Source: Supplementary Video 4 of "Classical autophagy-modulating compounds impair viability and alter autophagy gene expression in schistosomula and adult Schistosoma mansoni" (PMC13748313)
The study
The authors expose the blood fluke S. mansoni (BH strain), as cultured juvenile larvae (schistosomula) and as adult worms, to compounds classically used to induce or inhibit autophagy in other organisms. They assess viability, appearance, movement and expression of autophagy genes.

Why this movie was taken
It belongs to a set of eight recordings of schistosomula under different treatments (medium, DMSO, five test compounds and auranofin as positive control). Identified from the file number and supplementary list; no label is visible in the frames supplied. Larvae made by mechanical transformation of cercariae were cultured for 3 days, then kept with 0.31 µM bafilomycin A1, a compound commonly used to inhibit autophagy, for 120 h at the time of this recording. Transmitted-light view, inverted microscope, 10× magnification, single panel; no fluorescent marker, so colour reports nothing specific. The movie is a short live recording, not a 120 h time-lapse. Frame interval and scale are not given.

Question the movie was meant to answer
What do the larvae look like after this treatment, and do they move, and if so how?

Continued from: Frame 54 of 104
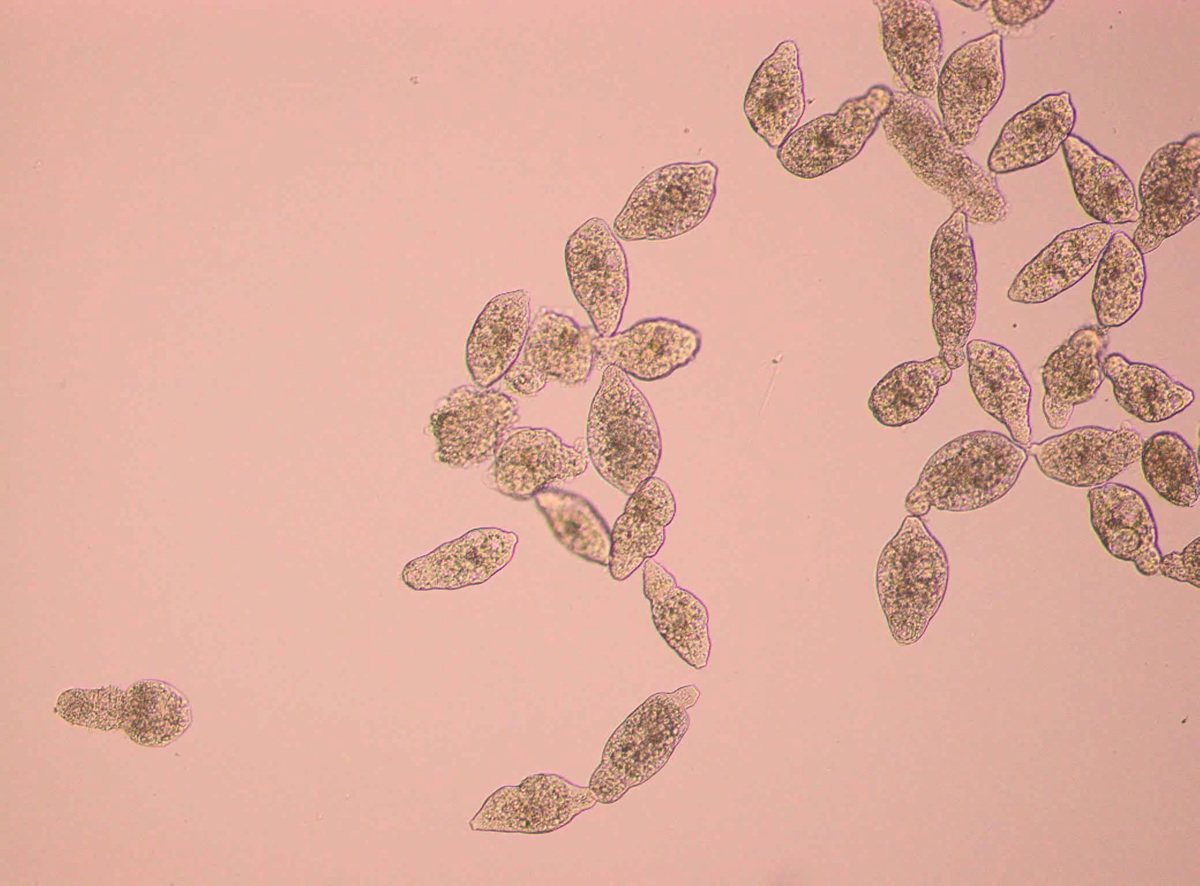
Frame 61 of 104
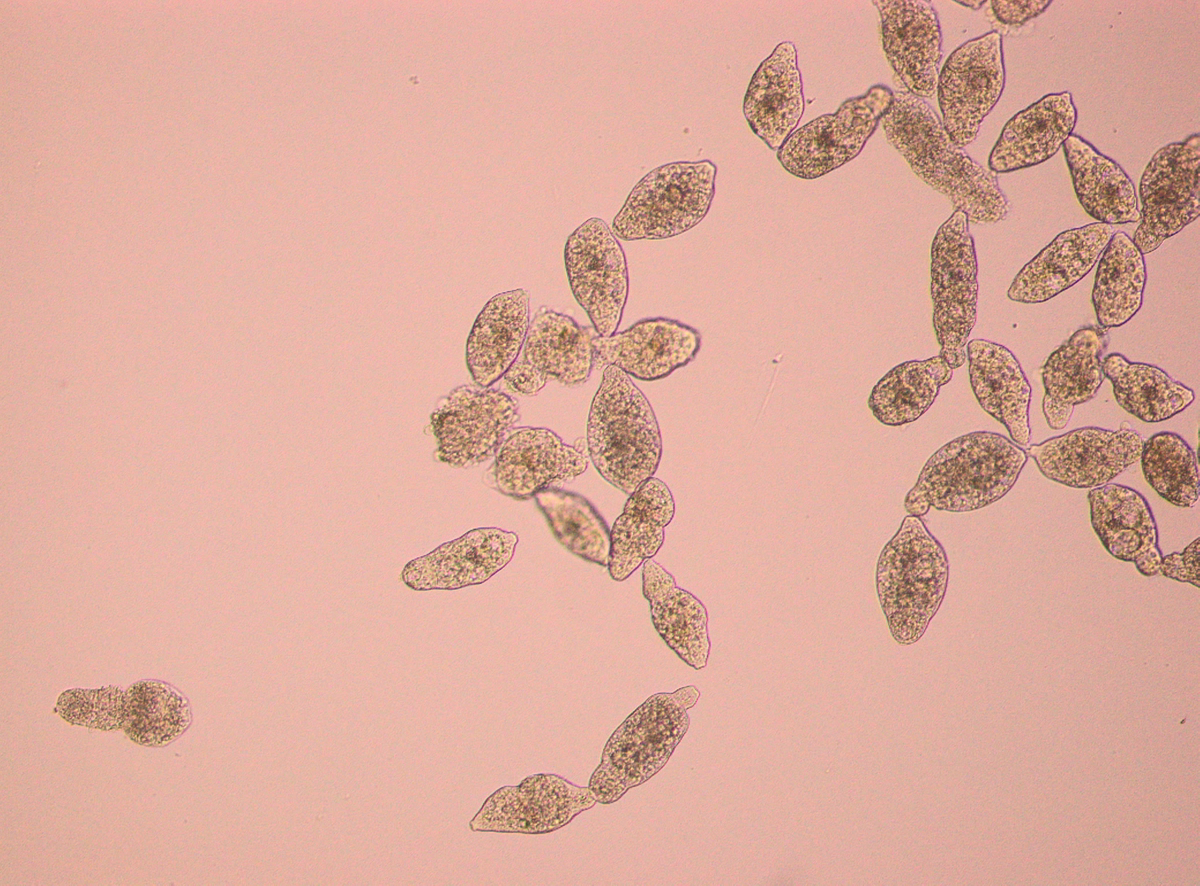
The larvae remain inactive, but contact is loosening at the one place in the crowded group where three tips meet. Two of these larvae keep their tips together and draw slightly away from the third, opening a thin slit between it and its neighbour's flank. None of the three changes length appreciably, so they are probably drifting apart passively and no contraction is needed. The contact therefore looks weak, or was never a firm attachment. At the top of the central chain, one larva's tip shifts minutely, but its body does not shorten or bend, so I would not call this a muscle twitch. The smooth-outlined larva lying free beside the ragged cluster touches no neighbour, yet neither of its ends extends or probes.

The ragged larvae hold their shape and small surface blebs, with no clear shedding. Damage may not be confined to that cluster: an elongated larva in the crowded group also has a pale, fuzzy margin, although defocus could contribute. If its tegument is indeed failing, the surface can deteriorate without the body first rounding up, perhaps because the underlying muscle stopped while still extended. The mixture of smooth and ragged bodies probably reflects different degrees of injury among larvae given the same treatment, but these frames show no larva passing from one state to the other.

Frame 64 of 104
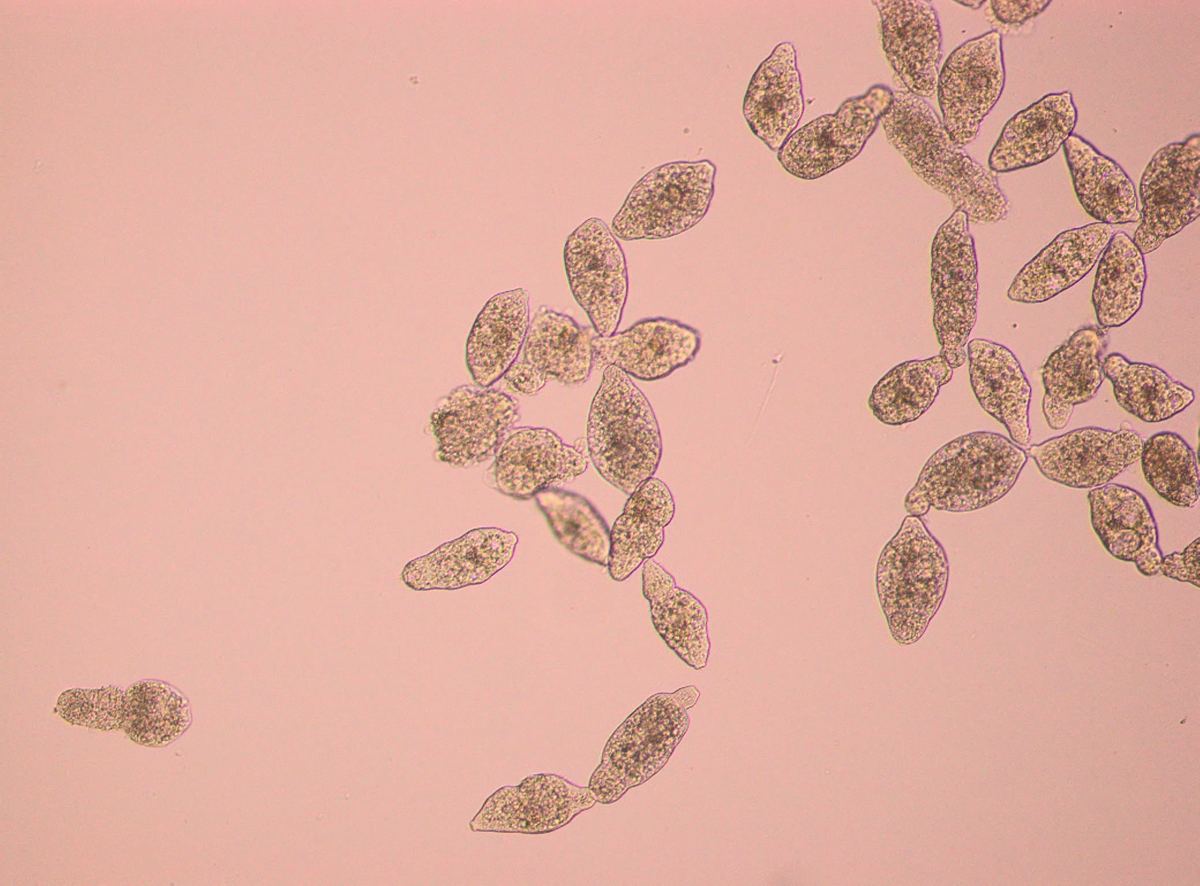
The larvae stay inactive over these three frames: none lengthens, shortens or bends, and no contact visibly breaks or forms. The elongated larva with the fuzzy margin keeps its surface texture and sheds nothing visible, so its possible tegument damage is not advancing here.

The range of postures says something about the kind of stillness, though less than it first seems. A slender, extended larva in the crowded group lies next to short, rounded bodies with narrow end-knobs, and all are equally quiet, which suggests they did not all stop in one identical state. Yet most are short and plump: in the study's medium and DMSO recordings the larvae are typically longer and slimmer for a similar outline area. Praziquantel is known to cause calcium entry and a spastic paralysis in adult schistosomes (PMC6901322), so a sustained shortening by longitudinal muscle remains possible here, as does passive rounding of bodies whose muscle and nerve drive have failed. Posture alone cannot separate the two, and so brief an interval cannot exclude a slow movement cycle.

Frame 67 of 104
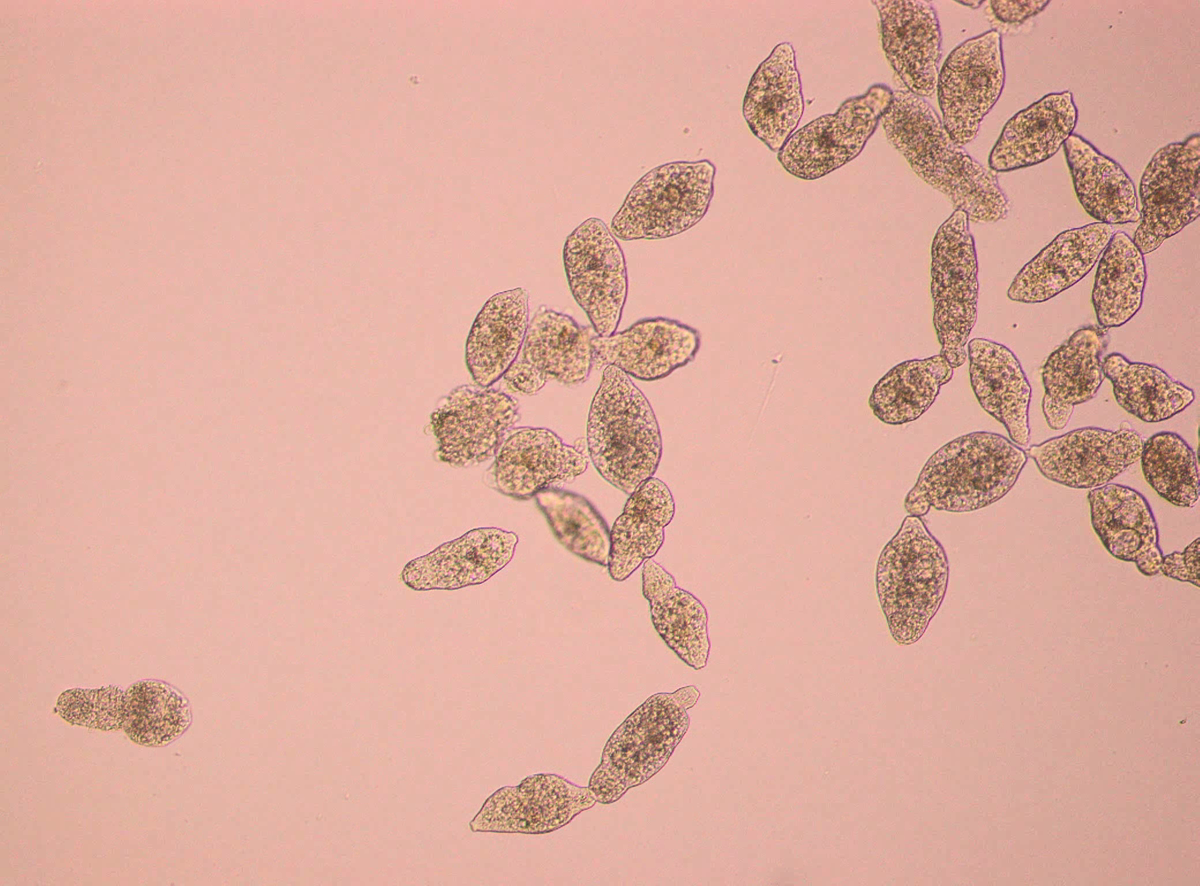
The larvae remain inactive across these three frames: none lengthens, shortens, bends or changes its contacts, so there is still no sign of the muscle layers working against each other.

In the crowded group, one irregular, dark-bodied larva holds out a smooth, paler lobe that neither extends nor withdraws. If the lobe is a body end, the larva is not using it to probe. If it is a large tegument bleb, it is not filling or bursting. Its neighbour at the tip-to-tip junction keeps a mostly even outline but has what looks like a tiny clear bump near its far end, also unchanged. This could be a small bleb, which would fit graded surface damage among the larvae, although the view cannot confirm it. So short an interval adds little to the evidence for suppressed movement, and whether these larvae are alive remains unresolved.

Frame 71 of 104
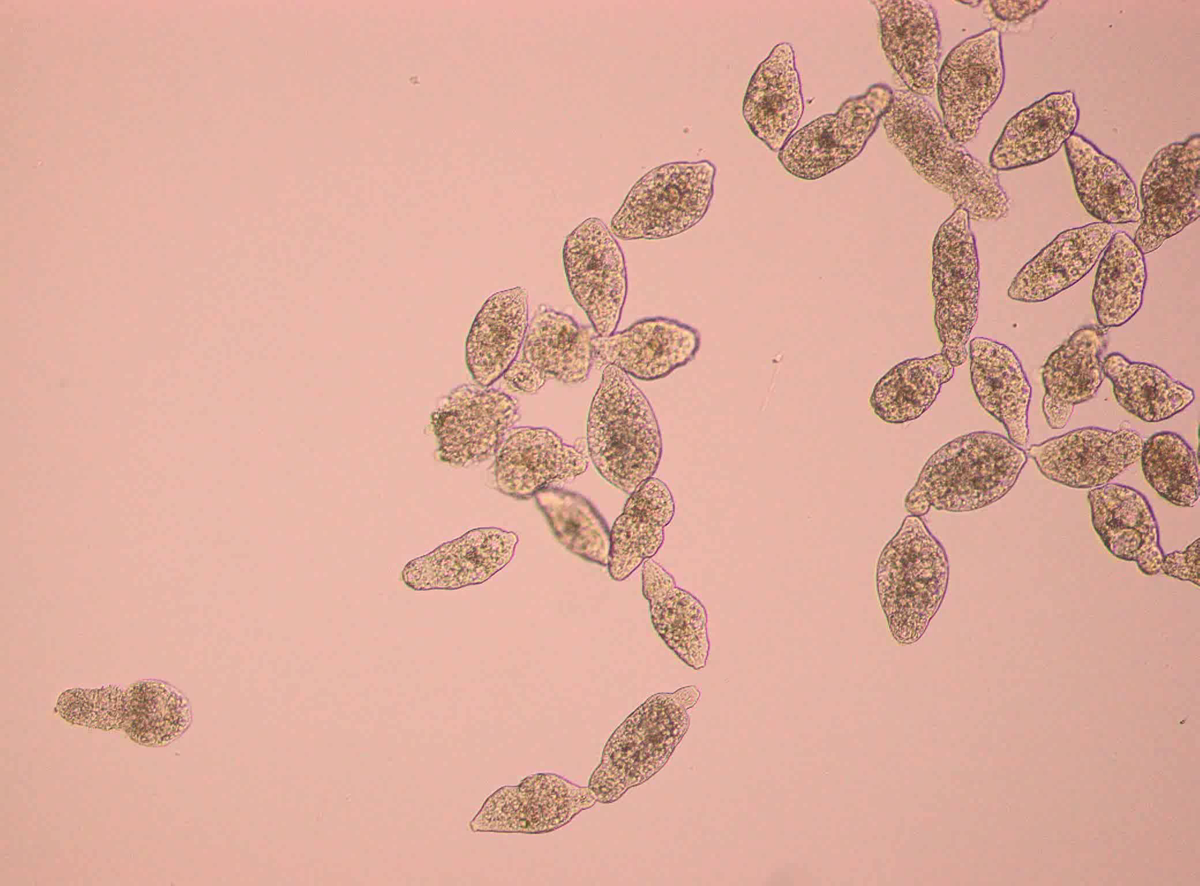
The larvae perform no stretching, shortening or bending over these frames, but those in the upper part of the crowded group shift together, each by about 1% of a body length. The slender larva carries the short, knobbed one at its end along with it, and the larva with the fuzzy margin moves the same way without shedding anything visible. Each body keeps its own length as it goes. Neighbours travelling as a loosely linked raft point to passive drift of touching worms in the medium, and the isolated larva and the free larva beside the ragged cluster barely move, so the whole field is not sliding.

The size of the population is informative. More than thirty larvae are in view, and each would normally run its own stretch-and-shorten cycle, out of step with its neighbours. In the study's medium and DMSO recordings, of roughly similar frame number, most larvae visibly bend or change length, some by about one and a half times. If these larvae were merely pausing between movements, some should be caught mid-cycle. Since none has shown a clear cycle, a widespread loss of muscle drive is likelier than coincident pauses. The stillness does not show whether nerve, muscle or energy supply has failed, or whether the smooth-outlined larvae are dead.

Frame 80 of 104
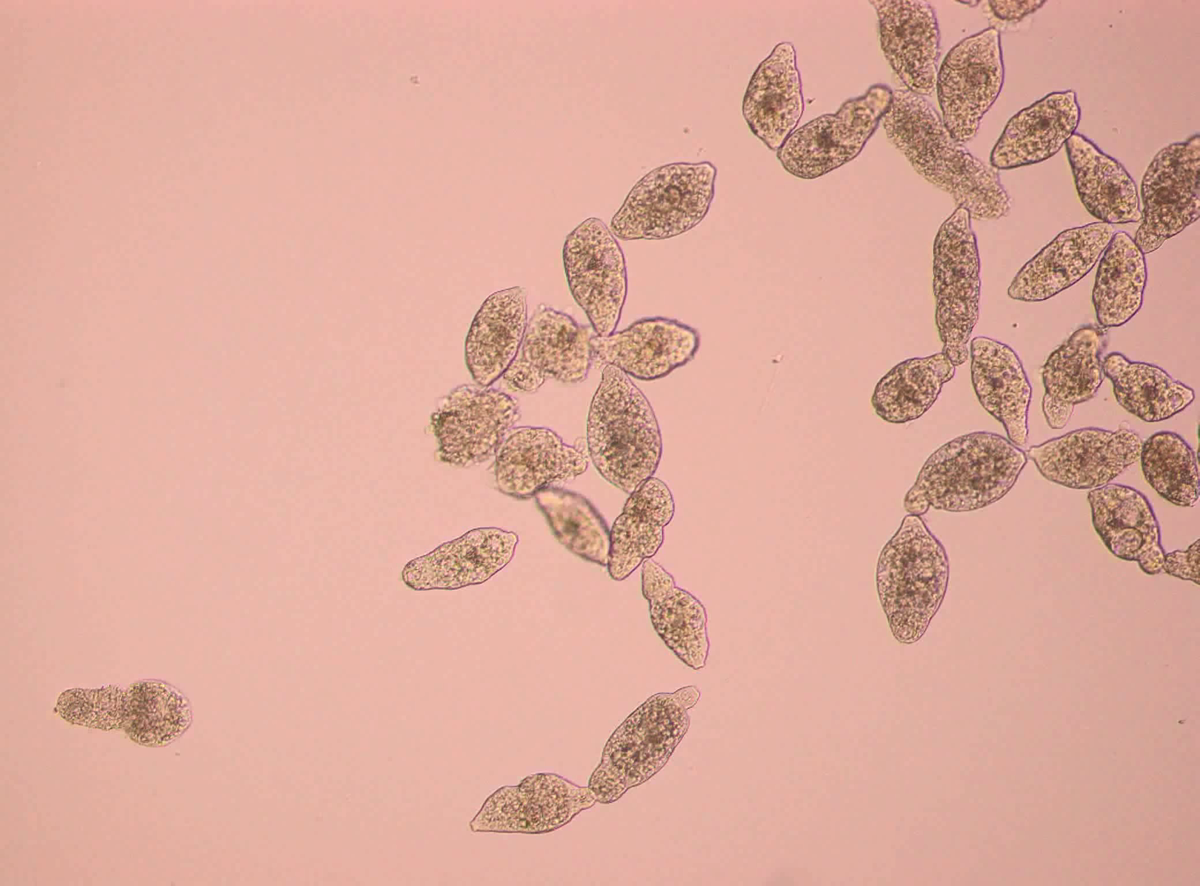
The larvae remain inactive through this interval: none lengthens, shortens or bends, and the lobe on the irregular, dark-bodied larva neither extends nor withdraws. The upper part of the crowded group drifts on the same way by about another 1% of a body length, more slowly than before, with the slender larva and the knobbed one at its end still travelling together. Most tip-to-tip contacts hold. At the three-way meeting point the upper larva's tip stands clear of the other two, which stay joined. With no larva in the group starting a cycle here either, a widespread loss of muscle drive becomes a little likelier than coincident pauses.

The slender larva has a gently scalloped margin along part of its body. These ripples do not travel or smooth out, so they are not a passing wave of circular-muscle contraction. They are probably fixed folds of tegument over a body wall that has stopped moving, although shallow blebs could look similar. The ragged larvae shed nothing visible, so surface damage remains static on this timescale. Whether the smooth-outlined larvae are paralysed or dead is still open, and a response to touch or a viability stain would be needed to tell.

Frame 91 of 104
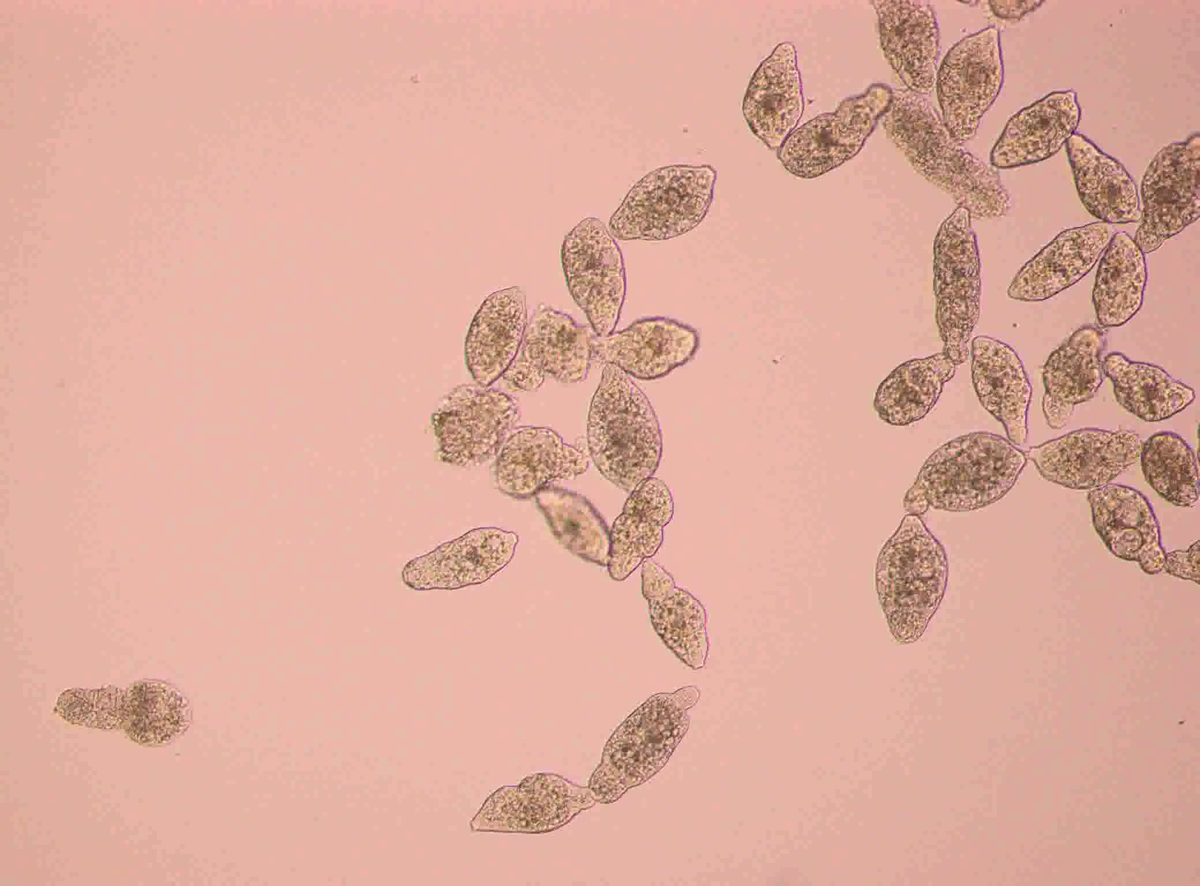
The larvae remain almost entirely inactive, with small movements of whole bodies in two places. At the top of the central chain, a larva's outer end settles by about 3% of its length and its contact end slides a little along its neighbour, gradually and in one direction, with no clear change in body length. The adjoining larva also shifts slightly the same way, so slow passive drift of a touching pair is likelier than a twitch. In the crowded group, the short, knobbed larva beneath the slender one begins to swing about its end-knob by about two degrees, again at constant length. Weak residual muscle tone in these animals is not excluded.

Even if muscle contributes, the movement is far short of the coordinated stretching needed to probe or crawl. The ragged neighbours keep their blebs and shed nothing visible. Bodies free to shift and turn but not reshaping themselves still fit lost neuromuscular drive, without showing which larvae are dead.

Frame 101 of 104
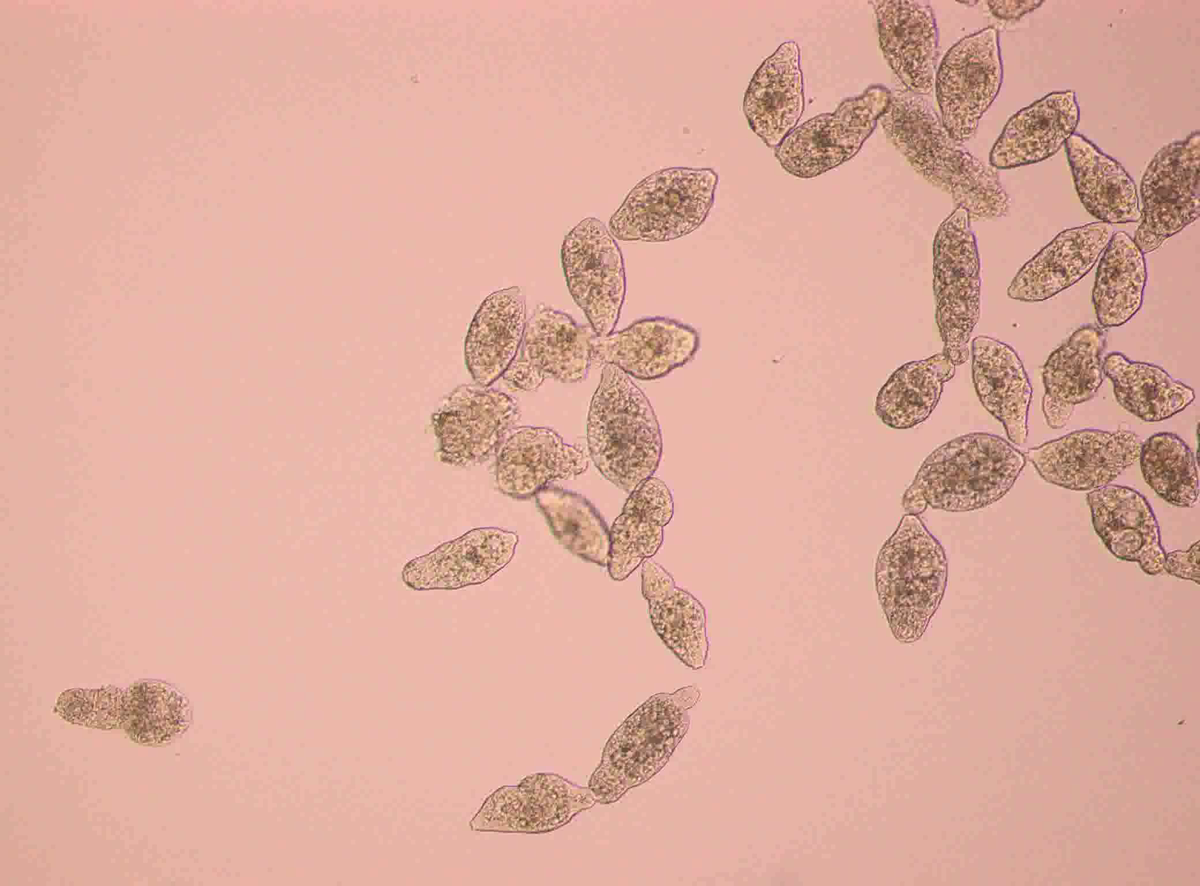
The larvae are still nearly inactive, but the short, knobbed larva beneath the slender one in the crowded group turns visibly. Its rounded body swings by about four degrees while its end-knob stays in place against the slender larva's tip, and its body length does not change. The neck looks slightly more pinched afterwards, which probably comes from seeing a turning body at another angle. Since the same larva swung the opposite way at the start of the recording, it behaves like a body loosely hinged at its knob. Weak local circular-muscle tone could contribute, but nothing here requires it.

A knobbed larva at the top of that group also slides slightly along its neighbours without clearly changing shape, and the larva beside it turns back by about four degrees. The top larva of the central chain continues its small settling. Because these shifts differ in direction, a single flow or stage movement does not explain them all, but each is a movement of a whole body, as touching worms nudged by local currents would show.

None becomes a stretch-and-shorten cycle, so coordinated motility still appears lost, with weak activity in a few larvae not excluded. The ragged larvae shed nothing visible.

